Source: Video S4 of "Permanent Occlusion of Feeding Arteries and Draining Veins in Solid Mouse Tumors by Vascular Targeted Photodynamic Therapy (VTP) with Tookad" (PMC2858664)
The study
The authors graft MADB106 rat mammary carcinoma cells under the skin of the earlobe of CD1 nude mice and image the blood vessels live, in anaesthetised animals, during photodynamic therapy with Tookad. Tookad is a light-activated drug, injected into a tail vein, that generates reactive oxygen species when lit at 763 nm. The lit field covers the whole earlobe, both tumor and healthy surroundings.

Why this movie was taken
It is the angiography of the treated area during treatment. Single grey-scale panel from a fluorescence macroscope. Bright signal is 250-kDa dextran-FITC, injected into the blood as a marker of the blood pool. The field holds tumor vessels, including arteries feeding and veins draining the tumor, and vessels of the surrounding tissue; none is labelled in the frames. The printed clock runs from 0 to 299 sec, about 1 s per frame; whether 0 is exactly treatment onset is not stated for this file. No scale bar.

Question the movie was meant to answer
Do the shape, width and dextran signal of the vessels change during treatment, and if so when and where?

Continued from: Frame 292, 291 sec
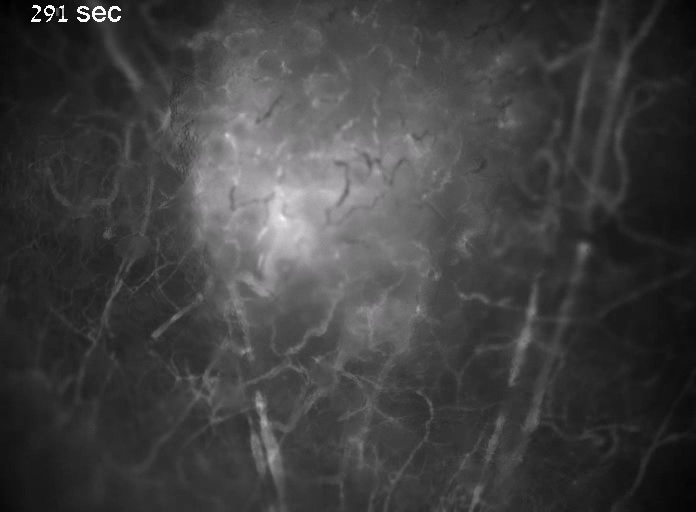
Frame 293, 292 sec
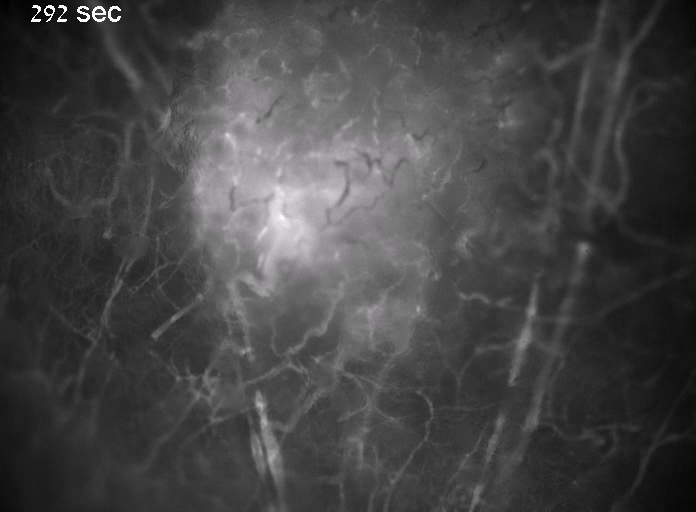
The vessels hold the same state through this second, so the closures around the tumor persist with no clear refilling. The narrower pair keeps its gap and tapered lower columns, although the plasma inside the outer column shifts slightly across its lumen, so its contents are not quite fixed. In the wider pair, the outer trunk stays interrupted just above its bright rounded end, and the inner vessel's bead-like plasma segments keep their lengths. Sustained spasm, clot or stalled packed cells all remain possible.

In the tumor, the curved, diagonal and branched dark columns keep their ends and courses, which fits red cells that are stalled or creeping too slowly to see in one second. The plasma streaks beside the core also stay in place. The core's glow looks marginally brighter, but a change this small is within frame-to-frame flicker and is not evidence of new leakage. Earlier abrupt switches mean that one quiet second cannot establish complete arrest.

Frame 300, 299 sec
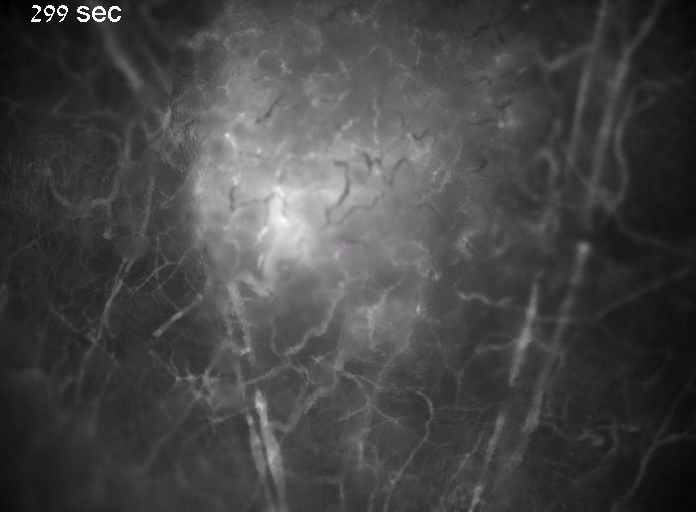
The tumor's circulation stays disrupted, but not fully arrested, to the end of the recording. In the narrower pair, the outer vessel starts to recover: from about 294 s dextran returns faintly along its upper remnant, partly into the gap and in its lower column, so one closure is beginning to loosen after about half a minute. The inner vessel's gap does not refill. A short twig off the winding vessel below the tumor core also seems to fill. The outer trunk of the wider pair remains interrupted, now for about a minute, and the main dark columns keep their courses. These favour sustained spasm, clot or stalled packed cells.

Across the movie, one pair of trunks narrows first, from about 25 s, as small vessels reroute plasma. Tumor glow and dark columns then grow, probably through dextran leakage and red-cell packing. The wider pair narrows and closes intermittently, and finally both pairs break. Healthy-side branches change too, so damage is not strictly tumor-selective. Without a marked onset or identified arteries and veins, treatment causation and vessel type remain inferences.

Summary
The paired trunks beside the tumor, probably arteries and veins, carry plasma to and from its kinked network. At 0 s both pairs are continuously filled. Large vessels respond early: both vessels of one pair narrow together from about 25 s, to roughly half width by 48 s. Small vessels reroute plasma over the same period. From about 50-90 s the tumor's glow grows, and from 72-90 s dark columns appear. Together these suggest dextran leaking through injured endothelium and red cells packing behind it. At 183 s dextran spreads abruptly around the core's kinked vessel, and its glow keeps growing.

The wider pair's inner vessel interrupts at about 100-124 s, then refills and empties repeatedly. Its outer companion narrows at 105-130 s, partly relaxes, narrows again at 183-200 s, reopens at 206-208 s and breaks by 238 s. The narrower pair breaks at 266-267 s.

The core's kinked vessel is bright at 0 s, dark at 129 s and bright again at 182 s, so it exchanged its contents; the columns that persist later are other vessels. The narrower pair's outer vessel is faintly refilling at 299 s, so flow is impaired but complete arrest is not shown.

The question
Partly answered. Vessel filling, dextran-column width and dextran distribution all change. Narrowing is first seen in one flanking pair, then in the wide trunk. Frames 129 and 182 s show the inner vessel of the wider pair interrupted, 245 s shows both its vessels segmented, and 299 s shows gaps in both pairs. Branches outside the tumor also change, so the response is not confined to it.

Column width is not wall width: with another sensitizer, wall-lining platelet aggregates narrowed the lumen without constriction (PMC2362794). Brightness steps across the whole field, as at 130 s, limit intensity comparisons. This file has no untreated phase or marked onset. A companion movie that marks onset shows a draining vein with steady width before light and for about the first minute, then markedly thinner by two minutes. This supports a treatment effect, but vessel type here stays unidentified.

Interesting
1. The inner vessel of the wider pair repeatedly loses plasma down to the same side-branch junction, and one refilling coincides with reopening of its companion. This could mark a spasm-prone segment or a point where opposing pressures meet. The repetition is clear, the cause uncertain. Labelled red cells would reveal flow direction, and a local vasodilator would test for spasm.

2. Both vessels of one pair narrow in step from about 25 s and later fail at nearly the same level. A constricting signal passing between artery and vein, or simultaneous direct injury, could explain this. The joint narrowing is clear; the mechanism is not. Wall imaging with a smooth-muscle reporter, together with labelled platelets, could separate constriction from wall-lining clot.

3. Tumor vessels switch between dark and bright contents while others nearby stay dark, so dark does not necessarily mean clotted. Confidence is moderate that the dark columns are mobile red cells. Labelled red cells, platelets and fibrin, imaged together with and without light or drug, would test this and reveal whether sludging precedes clotting.

